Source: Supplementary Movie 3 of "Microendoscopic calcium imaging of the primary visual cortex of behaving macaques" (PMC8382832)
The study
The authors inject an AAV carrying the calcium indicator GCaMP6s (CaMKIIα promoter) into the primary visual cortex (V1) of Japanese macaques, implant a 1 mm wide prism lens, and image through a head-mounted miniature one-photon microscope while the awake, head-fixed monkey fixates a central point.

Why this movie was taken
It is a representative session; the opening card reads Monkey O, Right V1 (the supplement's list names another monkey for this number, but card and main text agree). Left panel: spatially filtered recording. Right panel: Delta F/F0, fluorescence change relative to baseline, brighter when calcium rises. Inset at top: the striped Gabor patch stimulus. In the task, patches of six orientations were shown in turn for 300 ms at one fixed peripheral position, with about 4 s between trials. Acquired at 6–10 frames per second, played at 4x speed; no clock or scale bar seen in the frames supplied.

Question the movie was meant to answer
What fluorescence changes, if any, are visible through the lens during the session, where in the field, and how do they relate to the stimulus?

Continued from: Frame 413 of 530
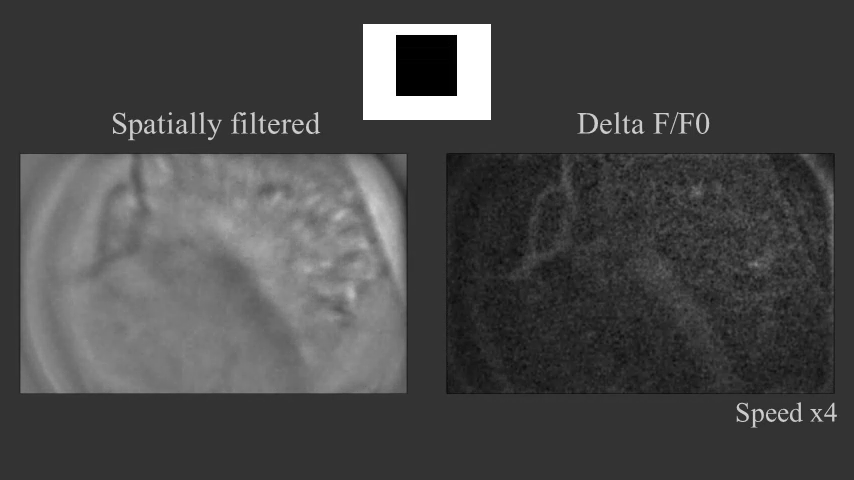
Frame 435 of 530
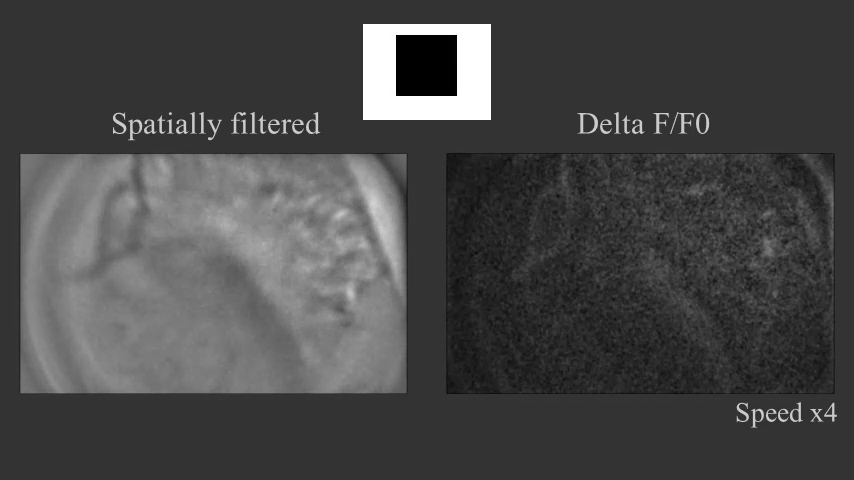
V1's labelled tissue has settled from the last response, and a patch with shallow oblique stripes then drives it again. The vessels and the dark band beside the border drop between two moments with the patch still showing, but this is the inverse of a rise in the granular tissue, which brightens about three frames after onset as on earlier trials. The speed of that drop need not mean fast calcium loss: it marks the quick onset of a pooled rise.

With the haze changing only modestly, a compact spot emerges in the middle granular tissue while the patch is on, and once it is off a second stands out just above it. These probably are two neurons firing, the first starting with the pooled response, the second a few frames later. Both rise far more than their surroundings, so a shared brightness change cannot explain them. The spot that lit after the previous patch has faded, and this brighter one lies slightly apart, so it may be a neighbour with a different preference. The streak in the upper tissue shows no response of its own.

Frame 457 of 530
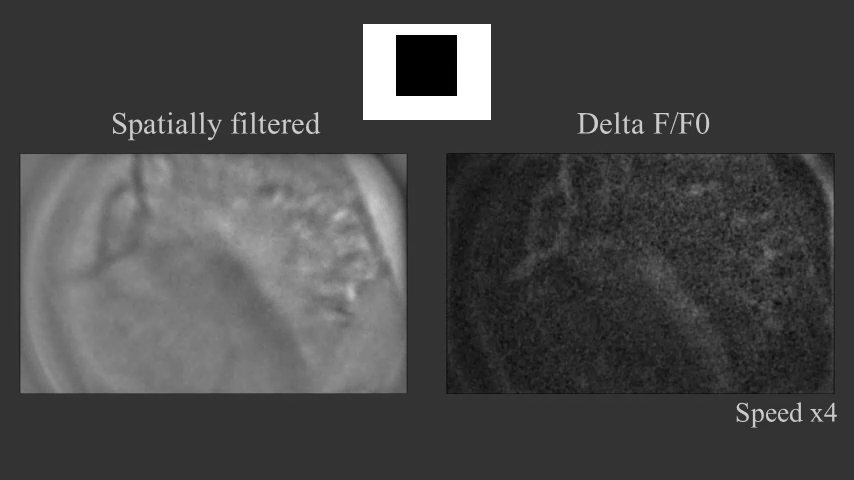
Two neurons in the middle and upper granular tissue probably complete a calcium transient here, giving one of the movie's best single-cell candidates for a response to the shallow oblique patch. With the screen blank, both compact spots strengthen just after offset, then decline. The upper one is lost first, while the lower lingers and is only faint by the end. Judged by the trial spacing, the decline takes roughly two seconds, which suits GCaMP6s releasing calcium. The different decay times could reflect burst size, or calcium in one cell starting from a higher level. Neither lit clearly after the first patch of this orientation, so the response is not yet repeatable.

Over the same period labelled tissue and the bright lens rim fall back while the vessel branches and the dark band beside the border brighten. This is the pooled response decaying, seen in reverse in the dark structures, rather than a second rise. The spots decline with that pooled signal but stood far above it. The streak in the upper tissue returns with the vessels; it lies over a dark structure, so it is probably not an active cell.

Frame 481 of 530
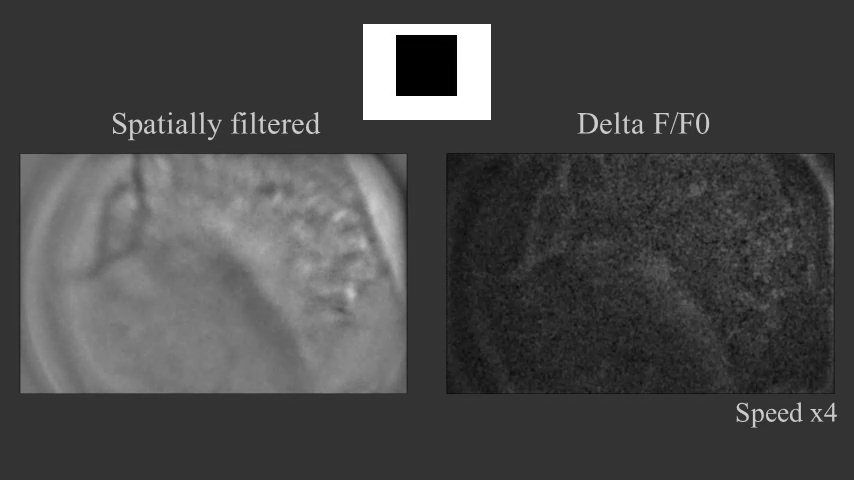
V1 gives a modest pooled response to its third horizontal patch. The granular tissue and border brighten from about three frames after onset, and the border cell near the middle of the field briefly stands out as a small spot, then fades. The vessels and the dark band beside the border, raised before the stimulus, weaken over the same frames and recover later in the blank period. That opposite course is what a rise in the surrounding labelled tissue should produce, so the dip marks the response rather than its absence. It is smaller than after the two earlier horizontal patches, perhaps because the tissue is now dimmer or the animal's state has changed.

A few faint spots show in the middle granular tissue and then blur, with none clearly sustained. The cell left glowing there from the shallow oblique patch keeps fading, and neither of that pair evidently responds again.

By the end, a rounder spot stands out in the upper granular tissue where the streak lay. It overlies a dark structure and has dimmed when labelled tissue brightened, as the vessels do, so it probably is not a neuron.

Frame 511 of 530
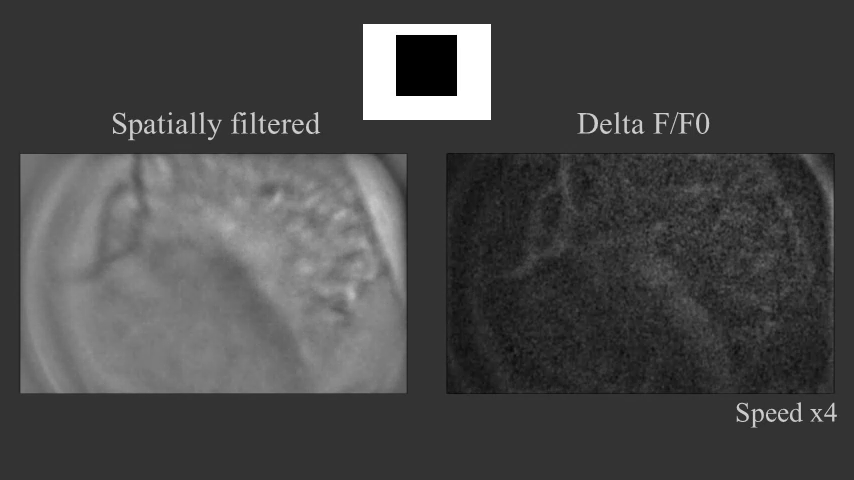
V1 responds to shallow oblique stripes tilted the opposite way from the last oblique patch, an orientation now shown for the third time. Labelled tissue and the border brighten from about three frames after onset, the strongest pooled rise since the slow dimming began. The border cell near the middle of the field stands out as a compact spot, and a cell in the upper granular tissue flashes briefly. The vessels and the dark band beside the border drop as the tissue rises, then climb back through the blank period as the response decays. The dip is thus the response seen in reverse, and its speed fits the onset of a GCaMP6s rise.

Trial-linked changes in blood volume occur in awake macaque V1 in other work (PMC9049970) and could add to the slow recovery, but they are not needed for the quick dip.

The group of cells that stood out after the previous patch of this orientation does not return, which favours spontaneous or state-dependent firing for that episode. The two cells active after the oppositely tilted patch are not clearly recruited, although one lies close to the brief upper flash, so their tuning stays unproven.

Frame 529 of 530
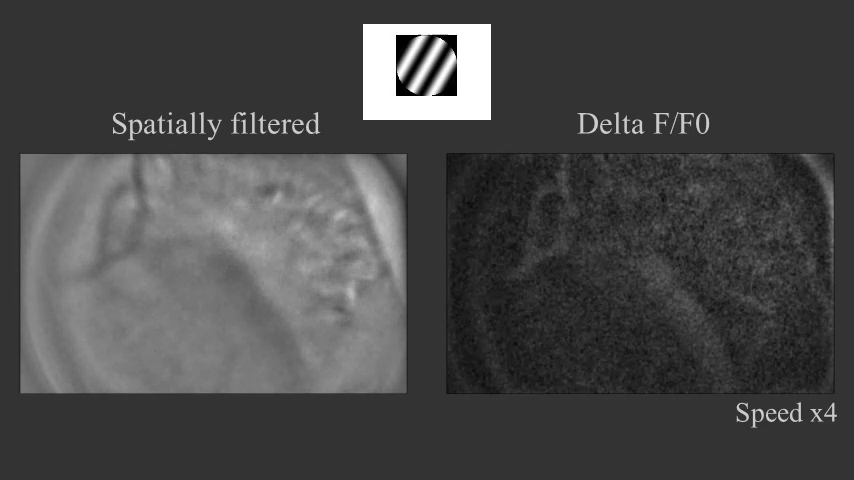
V1 stays in its between-trial state through the blank period, with no compact neuron showing a sustained calcium rise. Labelled tissue has settled to its dim level, so the vessel branches and the dark band beside the border remain raised. A small spot in the upper granular tissue shows only momentarily, too brief to count as a GCaMP6s transient.

Steep oblique stripes appear at the very end, the orientation that twice gave the strongest responses. The smooth bright band is already there, so this patch did not start it. The recording stops before the usual delay of about three frames has passed, so the test of a third repeat is missing.

Across the session, the best evidence for neural activity is of two kinds. Compact spots rise and fade independently of the haze, some after patches and others not. A pooled rise in the granular tissue follows nearly every patch with the same short delay, while vessels and dark band dip in reverse. The border cell and upper spots favoured steep oblique stripes on both complete trials, which suggests tuning without proving it.

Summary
V1 excitatory neurons should fire when a patch falls in their part of the left visual field; calcium enters and GCaMP6s brightens, then fades over a second or more. The inset shows fifteen patches from frame 43, each held for five frames and spaced 29–41 frames apart, cycling through six orientations in fixed order.

Fourteen trials are long enough to judge. After thirteen of them the granular tissue and its border brighten, starting about three frames after onset, peaking near five and fading over about 25. Compact spots, probably cell bodies, ride on this or fire on their own. The strongest patch-locked spots follow steep oblique stripes (frames 105–117, 318–339). A group of cells lights late at frames 289–313, and two more complete a transient at frames 427–457.

From about frame 335 labelled tissue slowly loses roughly a fifth of its contrast, so vessels and a dark curved band look brighter. The second vertical patch, at frame 359, falls in this decline and is the one trial without a clear pooled rise.

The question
The movie largely answers it. Fluorescence rises in the granular tissue and on its border, while the large smooth area stays quiet. The pooled rise is tied to patch onset, and no patch-free moment rises as steeply, although one slower rise (frames 190–200) occurs without a patch. Vessels and the dark band dip in reverse, early and late. In this filtered recording that is what brighter surroundings should produce, so the late dips are responses too. The tissue hardly shifts on these trials, so movement is not the main cause. The same onset-locked rise appears in the paper's two other movies.

Single spots are more mixed. Some follow patches (frames 111, 324, 401, 440); others appear without one or long afterwards (frames 31–37, 91, 197).

Orientation tuning is suggested, not shown. The border cell and two spots in the upper and middle granular tissue responded most to the same steep oblique patch on both trials, and a middle spot responded to the opposite steep tilt on both (frames 177 and 394). Each orientation has only two or three complete trials.

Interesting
The slow dimming is nearly proportional across the tissue, without appreciable blur, so defocus fits poorly. Lower resting calcium, a change in the animal's state, more light absorbed by blood, or less excitation could explain it; confidence in any one is low. Simultaneous imaging at a calcium-insensitive wavelength would separate these.

The pooled rise differs little in place between orientations. It probably mixes neuropil and out-of-focus cells, which affect single-cell signals in miniature microscopes in other work (PMC6448874). Blood volume could also contribute, since trial-linked blood signals occur in awake macaque V1 (PMC9049970), and a fixed, predictable sequence could entrain them. Omitted or randomly timed patches would test this. Exact delays in seconds stay uncertain, because five frames per patch and this trial spacing do not match 300 ms and 4 s.

The cell group at frame 313 does not return after the same orientation at frame 491, and the two cells at frame 440 were not clearly recruited by the first patch of theirs (frame 209). Spontaneous firing or changing brain state is likely. Many randomised repeats, with blank trials and the pooled signal subtracted from each cell, would show which spots are tuned.

